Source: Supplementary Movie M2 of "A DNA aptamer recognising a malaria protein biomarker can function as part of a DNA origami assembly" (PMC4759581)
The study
The authors build a flat rectangular DNA origami (about 90 × 60 nm; M13 single-stranded DNA folded by short staple strands). Twelve staples are extended with a 20-thymidine linker and a DNA aptamer against the malaria enzyme Plasmodium falciparum lactate dehydrogenase (PfLDH), placed in a line along one edge. They test how these aptamers behave once built into the origami.

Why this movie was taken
It belongs to the high-speed atomic force microscopy (AFM) series on dynamics, and is one of two movies cited for aptamer-modified origami without protein bound. The paper does not say whether free PfLDH was in the solution. There are no cells and no fluorescence: a sharp tip scans the sample, and colour presumably shows height (brighter is higher; no colour bar is given). Single panel; axes in nm, field about 120 × 80 nm. The printed clock runs from 0 to 9.15 s over 62 frames, about 0.15 s per frame.

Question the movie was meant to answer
What do the origami and its aptamer-modified edge look like over time when no protein is bound, and does anything move or change?

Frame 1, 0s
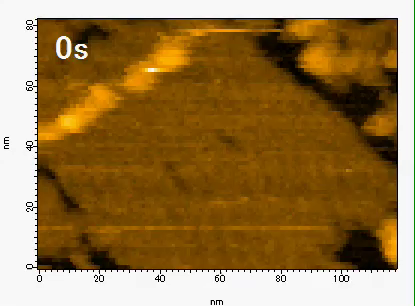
The system is a DNA tile: M13 single-stranded DNA folded by short staples into a flat sheet of parallel double helices, held together by crossovers and lying on a support, probably mica. Twelve staples in a line along one edge each carry a flexible 20-thymidine tether ending in an aptamer, a short DNA that folds into a shape recognising PfLDH. The tether should let each aptamer fold and swing clear of the sheet to reach the enzyme. The experiment asks how this edge behaves with no protein bound, and whether it can be told apart from a protein-occupied one.

At the start the sheet is intact and flat, its even height broken only by two faint slits, perhaps small gaps between helices or a missing staple. A raised, lumpy ridge is most likely the aptamer line. It resolves into about four mounds with a break midway, fewer than twelve, so neighbouring aptamers probably cluster or blur together under the tip. Flat material of similar height lies beyond the ridge. In companion movies of these tiles the aptamer line sits roughly 13 to 15 nm in from the tile's end, so this strip is probably the same tile's margin, with perhaps a second tile beyond. A deep gap running across the ridge's direction exposes the support and probably flanks the tile, with tall lumps beyond of uncertain identity. The ridge's brightest spot spans a single scan line, so it may be a moving tether or a tip contact, and one frame cannot show motion.

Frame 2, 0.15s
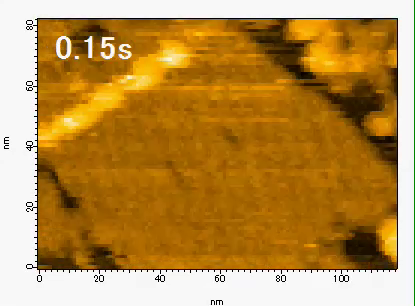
The tile holds its shape while its aptamer-bearing edge, if the ridge is that edge, seems to rearrange. The break midway along the ridge has closed into a nearly continuous band. The mound nearest the ridge's visible end stays put, but the single-line bright spot is gone and new high points lie elsewhere along the ridge. Everything looks brighter, yet the ridge keeps the same height relative to the sheet, about twofold, so the display range has merely adjusted to the loss of the tall spot. Rescaling would not fill the break.

A 20-thymidine tether is single-stranded and flexible, with a stretched length of roughly 10 nm or more, so an aptamer beside the break could swing across it. Free tethers move far faster than a scan, so each frame probably catches briefly settled positions. The tip could also have pushed one over, and one frame pair cannot exclude scan noise.

Both slits remain in place, which supports real gaps in a sheet whose crossovers keep the helices fixed.

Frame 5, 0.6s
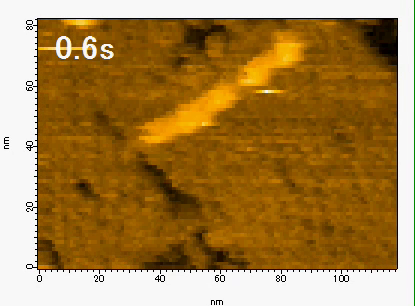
The tile itself hardly changes over this interval. Ridge, slits and gap all shift together by about 36 nm, so the scan window was recentred, and the brief stretching of the ridge at 0.45 s comes from that shift.

The whole ridge is now visible and about 60 nm long, close to the tile's nominal short side. The sheet continues flat for roughly another 20 nm beyond the ridge's far end before reaching the flanking gap, so the aptamers may not span the whole edge. The slits run roughly across the ridge, as expected if the helices end near this edge. The strip beyond the ridge is probably the tile's own margin. Dark cracks lie about 20 nm out, near where the tile should end, and flat material continues past them, so a second tile may be stacked there through its blunt helix ends.

The break is back at the same site, sometimes bridged by neighbours. In a companion movie of crowded tiles, both aptamer rows of a stacked pair also show a break near their middle, so the site is more likely built into the row's spacing than a missing aptamer on this tile. Single-line streaks, one far from the ridge, could be loose DNA or tip contacts.

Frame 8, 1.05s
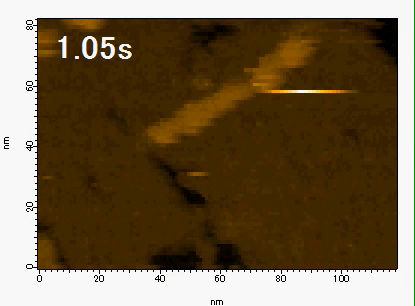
The aptamer line holds its place while the tethered DNA along it keeps shifting on a sub-second scale. The weak spot in the ridge narrows, is filled at 0.9 s, and is pinched again by 1.05 s. This repeat fits neighbouring aptamers intermittently crossing a fixed gap, though scan noise could contribute. A low mound appears about 8 nm beside the ridge, over the strip beyond it, at 0.9 s and remains at 1.05 s. It lies within a tether's reach, so it may be an aptamer that has swung out and settled there.

A very tall streak at 1.05 s begins near the weak spot, on a single scan line. At about 30 nm it outreaches one tether, so it is probably a tip contact with something loose, or the tip briefly losing the surface.

The apparent darkening is the height scale adjusting to that streak. Ridge, slits and seam drift together by only a few nanometres, so the folded sheet stays rigid.

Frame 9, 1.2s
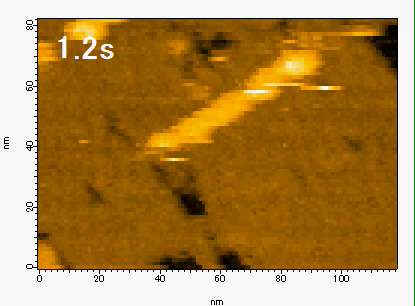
The tethered DNA along the aptamer line remains mobile while the tile beneath it stays rigid. At 1.2 s the ridge is continuous across the weak spot, but a very high point sits there on only one or two scan lines. This fits an aptamer or its tether caught briefly while crossing, rather than a lasting repair.

Thin streaks again leave the ridge at this site, on the same side as the tall streak at 1.05 s. Recurrence favours a loose strand repeatedly caught by the tip over a random loss of contact, although slow tip recovery could lengthen each streak beyond the tether's reach.

Toward the far end of the ridge, a tall mound spans several scan lines, so it is more likely aptamers temporarily piled together than a tip spike; bound enzyme cannot be excluded from one frame. The low mound beside the ridge persists faintly and drifts with it, suggesting settled DNA. With the tall streak gone, the sheet's contrast returns, supporting the height-rescaling explanation.

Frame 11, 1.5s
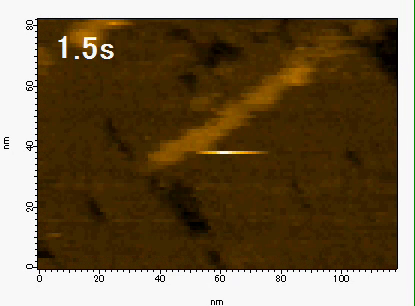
The aptamer line keeps reshaping in height while staying continuous, so its former weak spot now remains bridged for three frames, longer than the earlier brief fillings. The tall mound at the far end also lasts to 1.5 s, still about 2.6 times the sheet's height once the rescaling is allowed for. That persistence suggests neighbouring aptamers resting together for at least 0.3 s; bound enzyme still cannot be excluded from this stretch alone.

A second mound, several scan lines thick, rises toward the other end at 1.35 s. At 1.5 s a tall, single-line streak starts beside that place and darkens the display, but relative to the sheet the ridge there is still raised. Aptamers that piled up there have therefore probably stayed, with no clear sign that the tip dispersed them.

Since this streak arises away from the weak spot, yet on the same side of the ridge, I now favour tip overshoot over one loose strand at that spot. The low mound beside the ridge persists, supporting settled DNA, and the tile stays rigid.

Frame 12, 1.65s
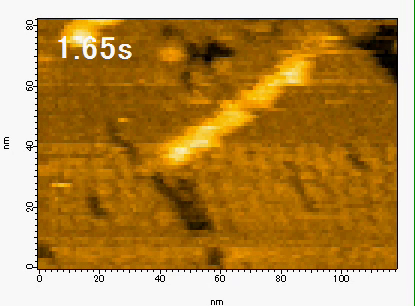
The aptamer line is still continuous, but its height is again uneven: it resolves into about five mounds, and the old weak spot has narrowed to its lowest since 0.6 s, though a step in the scan's baseline across this frame may exaggerate that. Neighbouring aptamers probably rest in small clusters that shift and merge. The far-end mound has now been seen since 1.2 s, so that cluster is fairly stable. The seam end of the ridge stops about 4 nm shorter than just before.

The low mound beside the ridge has shrunk to faint lines, while a compact one is clear farther out, about 25 nm from the ridge and so beyond a 20-thymidine tether's reach. It was already present at that place at 1.2 and 1.35 s. In a companion movie of crowded tiles, stacked pairs carry two aptamer rows about 25 nm apart, so this mound may be an aptamer of a neighbouring tile; an adsorbed staple strand is the alternative. The slits persist, so the tile stays rigid.

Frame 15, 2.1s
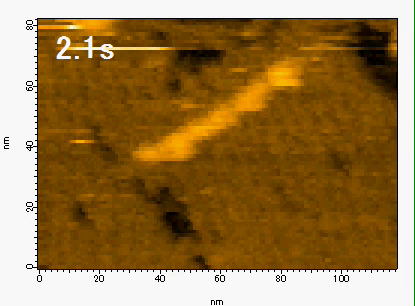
The aptamer line's end next to the seam changes position, while the tile itself stays rigid. Seam and slits drift together by about 5 to 6 nm. Measured against them, this end lengthens by about 5 nm at 1.8 s, recovering from its short state at 1.65 s, and pulls most of that back by 1.95 s. What lasts to 2.1 s is a sideways turn of 2 to 3 nm toward the strip beyond the ridge. Both moves are within a 20-thymidine tether's reach, so the outermost aptamers have probably swung and settled, though distortion from the drift could add a little.

The weak spot stays bridged and the far-end mound also persists through this interval, so some arrangements last for much of a second. The flatter look at 2.1 s mostly reflects height rescaling by a tall streak.

The compact mound, about 25 nm out, is clear at 1.8 s, fades at 1.95 s and is faintly back at the same place by 2.1 s, as expected of something held at one site that lies flat or escapes the tip for a time. Streaks now arise well away from the ridge too, so they need not come from its aptamers.

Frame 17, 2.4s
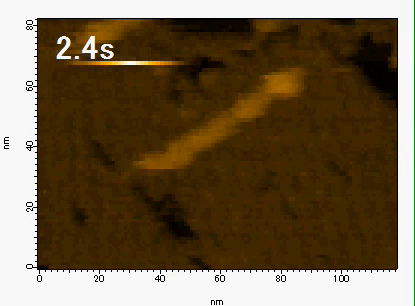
The aptamer line keeps its overall form, and the tethers seem to move mainly up and down within their clusters. The ridge stays continuous, with its former weak spot still bridged, and the seam end remains turned toward the strip beyond the ridge, which supports aptamers settled there rather than a passing scan distortion. At 2.25 s two high points stand on the far-end cluster and its neighbour, perhaps folded aptamers briefly stacked or lifted off the sheet. By 2.4 s a tall streak darkens the display, but relative to the sheet the far-end cluster is as high as before, whereas its neighbour has sunk. Only the neighbour's DNA has therefore flattened or moved aside.

The compact mound about 25 nm beyond the ridge is distinct again at 2.25 s. At 2.4 s the tall streak crosses its position and hides it, so the tip may have touched it, linking some streaks to loose or flexible material. Seam, slits and ridge drift together by about 3 nm, so the tile stays rigid.

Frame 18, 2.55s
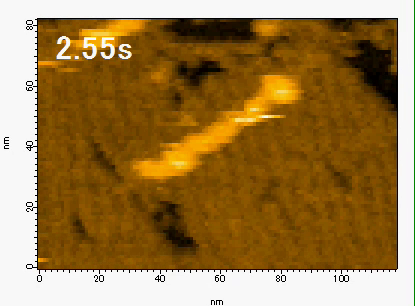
The aptamer line keeps its layout while the tethered DNA seems to lift or get caught at several points along it. The ridge is still continuous, and its seam end has stayed turned toward the strip beyond the ridge since 1.8 s, so the outer aptamers look settled. The far-end cluster keeps the height it had at 2.4 s, while its neighbour and a mound near the seam end have risen again relative to the sheet.

Just below the neighbouring cluster, a brief high signal spans about two scan lines and trails roughly 10 nm beyond the ridge. A tether could reach that far, so the tip may have snagged an aptamer, but overshoot would look similar.

The compact mound is visible at the same place, about 25 nm from the ridge, so it kept its position when the streak crossed it at 2.4 s. A fixed site fits DNA anchored to a neighbouring tile, though a firmly adsorbed strand would also stay. Faint low material also reappears beside the ridge, within a tether's reach.

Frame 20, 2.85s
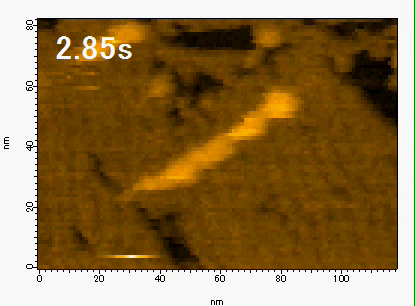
The raised clusters of the aptamer line sink together without disappearing, as expected of tethered DNA changing how it rests on the sheet. At 2.7 s the far-end cluster and its neighbour carry separate high points, close to three times the sheet's height, with waists either side of the neighbour. By 2.85 s both have dropped by about an eighth and the waists look shallower, but both still stand above the inner ridge. A streak elsewhere darkens the display at 2.85 s and makes the ridge look smoother than it is.

The seam end has also changed, from blunt and turned aside at 2.55 s to a thin taper in line with the edge, faintly reaching the seam. The outer aptamers have probably swung round or flattened.

At 2.7 s a streak over 20 nm long lies on the strip side of this end, opposite the trail at 2.55 s, so overshoot in one scan direction cannot explain both.

Seam, slits and compact mound drift together by about 4 nm, so the tile stays rigid. Additional small gaps show beyond the ridge near the main crack, about 15 to 20 nm out. This is near where the tile should end, so they may be loosened helix ends at a joint with the next tile.

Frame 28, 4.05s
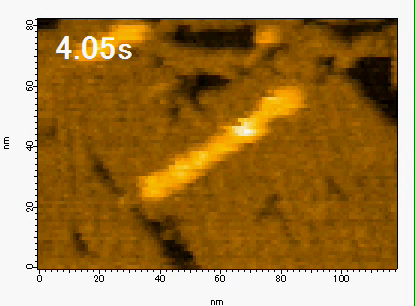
The tethered DNA keeps switching between low, spread arrangements and raised clusters at both ends of the line. The thin taper at the seam end lasts through 3.3 s, becomes blunt and tall at 3.45 and 3.6 s, looks thin again at 3.9 s and is blunt at 4.05 s. The seam barely moves, so drift cannot explain this; the outer aptamers probably fold back onto their neighbours and spread out again.

The far-end cluster stands high through this interval and is tallest at 3.9 s, about three times the sheet's height. By 4.05 s it has dropped back to the general level of the ridge, and the high point is now on its neighbour, where the adjoining waist has filled. A change that fast fits unbound aptamers better than stably bound enzyme, though it does not exclude brief binding. The old weak spot thins at 3.45 and 3.6 s and fills again, so it remains the lowest place even while bridged.

The compact mound fades to a trace but keeps its site, probably DNA there flattening. The main crack beyond the ridge persists with a changing outline, so it is a real gap, perhaps loose helix ends at the tile's end, while the aptamer-bearing sheet stays intact.

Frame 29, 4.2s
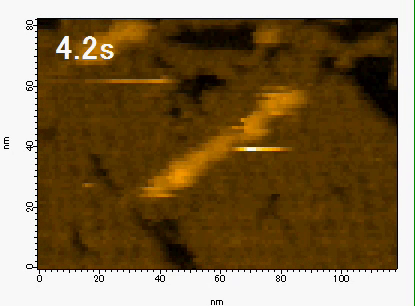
The tethered DNA redistributes again within one frame while the tile stays rigid; seam and gaps barely move. At the seam end, the blunt, broad cluster thins to a taper that still reaches about as far, and the mound just inward of it is now the ridge's highest point. Aptamers there have probably shifted inward, leaving less DNA at the tip. Streaks rescale the height and dim everything, but rescaling alone would not move the peak.

The high point on the far-end cluster's neighbour is gone and waists are clear again on both sides of that cluster, so the filling at 4.05 s was brief. Its ragged edge suggests that DNA moved as the tip crossed.

A single-line streak starts just off the ridge near this cluster and runs nearly 20 nm over the aptamer-bearing tile, too far for one tether alone. Another crosses the faint compact mound's site, perhaps touching the DNA there, though other streaks occur on bare surface.

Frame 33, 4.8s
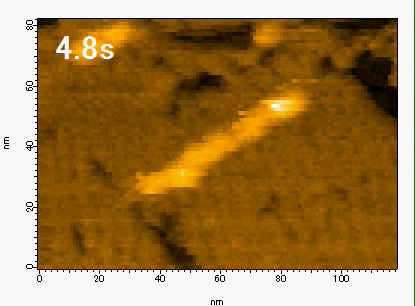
The tethered DNA gathers into a tall cluster at the far end while the waists beside its neighbour fill in. Separate mounds are still clear at 4.5 s, but by 4.65 s the ridge is much smoother there and the far-end cluster stands above the rest across several scan lines, just over three times the sheet's height, and it does so again at 4.8 s. Since it rises above the ridge within the same frame, height rescaling cannot explain it; unbound aptamers have probably piled up there. In a companion movie, rounded bodies on the aptamer line, presumably enzyme, reach about four to five times the sheet's height and are 15 to 20 nm wide, so a bound enzyme is less likely, though a brief visit remains possible.

The seam end stays narrow through 4.65 s, then by 4.8 s is broad and turned aside toward the strip beyond the ridge, much as at 2.55 s. This return suggests the outer aptamers swing reversibly between a few resting positions.

A side lobe of the main crack beyond the ridge opens wide at 4.65 s and has mostly closed by 4.8 s, as if loose helix ends there shift or are pushed by the tip. Ridge and slits barely move, so the aptamer-bearing tile stays rigid.

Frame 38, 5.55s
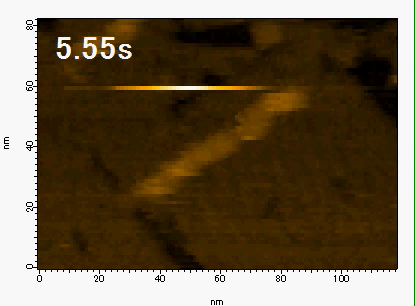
The far-end aptamers hold their tall cluster until 5.25 s, spread lower at 5.4 s, and are raised again by 5.55 s. The cluster has stood high since 4.65 s, about 0.6 s, and is compact and rounded just before thinning at 5.4 s to a single-line high point. At 5.55 s a streak darkens the whole display, but relative to the sheet the cluster has regained its height. Its neighbour rises only at 5.1 s, with a ragged edge, so a tether there was probably lifted or caught as the tip crossed. Reversible piling of unbound aptamers explains all of this, and a dip lasting one frame fits loose DNA better than bound enzyme, though brief binding remains possible without calibrated heights. At the seam end the turned-aside shape is gone by 5.4 s, again with little seam movement.

The main crack beyond the ridge breaks into separate patches by 5.1 s, then narrows to a thin, bent line by 5.25 s, probably as loose helix ends settle back across it.

The streak at 5.55 s spans over 60 nm, far beyond any tether, so it is more likely the tip lifting off or dragging debris. The waist beside the neighbouring cluster still shows.

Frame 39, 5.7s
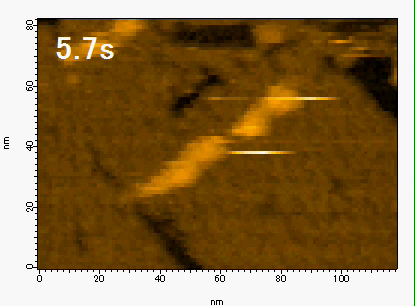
The aptamer line parts again near its middle, so the tethered DNA that had bridged this site has probably moved aside. At 5.55 s the ridge was merely waisted between the far-end cluster's neighbour and the inner ridge; now only a thin, low connection remains. Both sides stay high in the same frame, so height rescaling cannot explain the break. It lies within a few nanometres of the original weak spot, which supports a fixed site that neighbouring aptamers cover for a time. The bordering mounds end abruptly along scan lines, so DNA may have jumped, or been pushed, as the tip crossed. A streak starts at the ridge just beside the break, but runs over 20 nm across the aptamer-bearing tile, too far for one tether alone.

The seam end thins to a taper with a broad mound inward, repeating the 4.2 s arrangement. The crack beyond the ridge persists and the seam barely moves, so the aptamer-bearing tile stays rigid.

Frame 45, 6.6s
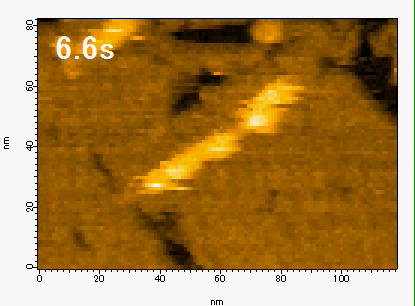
The tethered DNA opens its middle break for longer than at any earlier point, then bridges it again. After closing at 5.85 s, the weak spot is parted from 6.0 to 6.45 s, with at most a faint link, and a narrow neck rejoins the ridge at 6.6 s. At 6.45 s the gap is widest, about 4 nm: the inner mound is rounded and leans over the aptamer-bearing tile, while the outer part of the line, the far-end cluster with its neighbour, has shifted about 2 nm toward the strip beyond the ridge. Aptamers bordering the site have probably folded back to opposite sides, then one swung across. Flat, scan-aligned edges mean the tip may have helped.

As the neck returns, the neighbour cluster becomes tall over several scan lines while the far-end cluster is lower, so DNA has probably gathered inward from the end; brief enzyme binding cannot be excluded. The seam end is blunt at 5.85 s and tapered again by 6.0 s, so that switch takes a frame or less.

The crack beyond the ridge widens and splits into two patches by 6.6 s, consistent with loose helix ends shifting, while the seam hardly moves and the aptamer-bearing tile stays rigid.

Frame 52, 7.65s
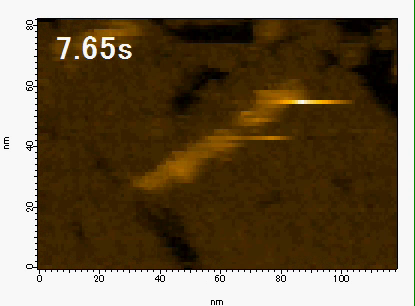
The tethered DNA beside the weak middle site keeps opening and spanning the break, while the tile beneath stays rigid. A neck still joins the ridge at 6.75 s, only low fragments remain at 6.9 s, and the sides stay mostly separate through 7.35 s before nearly meeting at 7.5 s. At 7.65 s tall streaks rescale the height, so a low bridge there is hard to judge.

The neighbour cluster stands tall over several scan lines at 6.9 s, but by 7.2 s the highest point lies about 10 nm away on the far-end cluster. Shifting piles of unbound aptamers explain this more simply than one stably bound enzyme.

From 7.35 to 7.65 s, streaks leave the inner mound beside the break at nearly the same place. This recurrence revives the idea of a loose tether repeatedly caught there, though the last streak runs about 20 nm, so tip overshoot probably lengthens it.

Beyond the ridge the crack's two patches rejoin into a bent line, consistent with loose helix ends shifting.

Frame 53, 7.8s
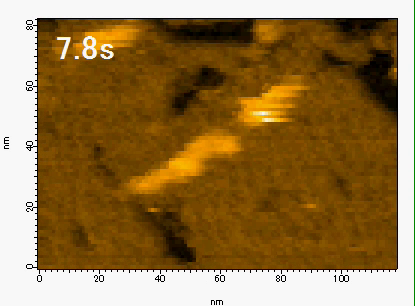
The tethered DNA leaves the sparse middle site clearly open. With the height scale restored, no bridge shows between the inner mound and the far-end cluster's neighbour, so the low link I could not judge at 7.65 s is absent now. The inner mound ends blunt and rounded, leaning toward the aptamer-bearing tile, much as at 6.45 s, so its outer aptamers have probably folded back again. The streak that left this mound in recent frames is gone, and its surface looks smooth, as if any loose tether there has settled.

Beyond the break, the DNA looks more restless. The neighbour carries two high points on nearby scan lines with a lower line between, and its side facing the aptamer-bearing tile is comb-like. At roughly 2 ms per line, this suggests tethers lifting or being caught between successive tip passes, although overshoot lengthens the teeth. A stably bound enzyme should look steadier.

The seam and slits barely move, so the tile stays rigid.

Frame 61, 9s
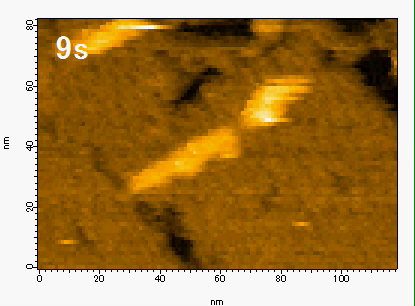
The tethered DNA on either side of the weak middle site keeps reaching across it without joining for long. A thin, low link nearly spans the break at 8.4 s, a small projection from the far-end cluster's neighbour points into it at 8.55 s, the two sides come closest at 8.7 s, and the inner mound still tapers almost to the neighbour at 8.85 s. By 9 s that mound is blunt and hooked toward the aptamer-bearing tile, the folded-back arrangement seen at 6.45 and 7.8 s. This return supports border aptamers swinging between a few resting positions over a fixed gap.

The neighbour is tall at 7.95 s, sinks and stays lower through 8.55 s, and is tall again from 8.7 to 9 s. A steady bound object should not sink for half a second and recover, so reversible piling explains this most simply, though brief enzyme binding remains possible. The seam end also turns from a taper to a blunt tip.

Beyond the ridge, the main crack narrows, probably as loose helix ends settle. The aptamer-bearing tile stays rigid.

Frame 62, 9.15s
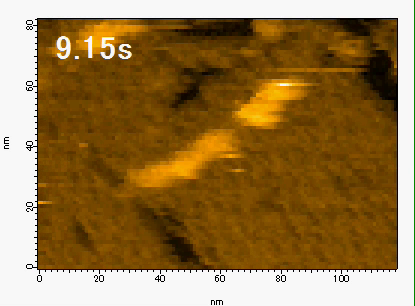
The tethered DNA at the weak middle site is caught partway through another rearrangement, and the break stays open to the end of the movie. The inner mound's hook toward the aptamer-bearing tile is mostly gone. Two separate single-line marks remain near its former place, one about 10 nm off the ridge. Both are within a tether's reach, so an aptamer there may be touched on some tip passes and missed on others, though loose debris could look similar.

The neighbour cluster looks dimmer only because the display has rescaled; relative to the sheet it is still nearly as tall as at 9 s. A waist now parts it from the far-end cluster, which carries a new one-line peak, so DNA there has probably shifted or was snagged. Local changes of this kind favour unbound aptamers, without excluding brief enzyme binding.

The crack beyond the ridge branches again without growing, while seam and slits keep their places. Over nine seconds, then, the aptamer-bearing tile stays rigid while its edge keeps rearranging, with the tip possibly contributing.

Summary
The system is a DNA tile: M13 DNA folded by staples into a flat sheet of crossover-linked helices. Twelve aptamers on flexible 20-thymidine tethers, lined up along one edge, should be able to fold and reach PfLDH. The presumed aptamer line is a raised ridge about 60 nm long and about twice the sheet's height above the deepest gaps, resolved into four or five mounds rather than twelve, so neighbouring aptamers probably cluster or blur together. After the scan window was recentred (by 0.6 s), the tile drifted several to about 15 nm as one body until 2.85 s and then barely moved. It stayed rigid, its slits still in place late in the movie.

The ridge kept rearranging. A weak spot near its middle, always within a few nanometres of the same place, was open at 0 s and mostly bridged from 0.75 to 5.55 s. It parted at 5.7 s, reclosed at 5.85 s, opened again at 6.0 to 6.45 s, and was mostly open from 6.9 s to the end. From about 6 s the outer part of the line also sat about 2 nm farther toward the strip beyond it, and its tall cluster stood more often on the inner mound than at the far end. The seam end alternated between taper and blunt tip, and clusters rose and fell, notably at the far end from 4.65 to 5.25 s. Tethered DNA probably piled up, spread and swung, perhaps pushed by the tip.

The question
The movie answers partly. Without deliberately bound protein, the tile looks flat and rigid, while its modified edge is a lumpy, restless ridge. Compare 1.5 s (continuous), 2.85 s (tapered seam end), 5.7 s (newly parted) and 9.15 s (widely broken). The overall brightness jumps are display rescaling, but changes within the ridge are not, because neighbouring mounds change differently in the same frame, and after 2.85 s the seam stays nearly still. A lasting bound enzyme is unlikely: in a companion movie, rounded bodies on the aptamer line, presumably enzyme, stand about four to five sheet heights tall and 15 to 20 nm wide, and one that arrives partway stays for over 40 s, whereas ridge clusters here rarely exceed three sheet heights and change within a frame or a few. The movie cannot identify single aptamers, separate their own motion from tip pushing, or exclude brief binding, since heights are uncalibrated and free PfLDH is not excluded. Single-line streaks, as at 5.7 s, are weak evidence of tether motion.

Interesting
First, the break recurs at one site and is open far more often after 6 s. Both aptamer rows of a stacked tile pair in a companion movie also break near their middle, so a wider spacing built into the row is more likely than an aptamer missing here. Its later opening may be tip wear: fast scanning removes even streptavidin held by a single biotin from origami (PMC7496922). I am fairly sure the break recurs, less sure why. Imaging many tiles at different tip forces, and moving or adding aptamer staples at that site, would test this.

Second, some arrangements last 0.3 s to over a second, far longer than a free tether should hold a position. Aptamers may stick to each other or to the sheet. I am moderately confident. Changing salt, tether length or aptamer sequence, with thymidine-only tethers as control, would test it.

Third, a crack 15 to 20 nm beyond the ridge changes shape (2.85, 5.7, 9.15 s). Aptamer rows on other tiles sit 13 to 15 nm inside the tile's end, so the strip beyond the ridge is probably the tile's own margin, and the crack may mark loose helix ends where a second tile abuts. A compact mound keeps one site about 25 nm out, the spacing of paired rows on stacked tiles, so it may be the neighbour's aptamer. Such closeness might crowd enzyme access. I am confident of the changes, not of the joint. Isolated tiles, lower tip force and binding assays would test it.

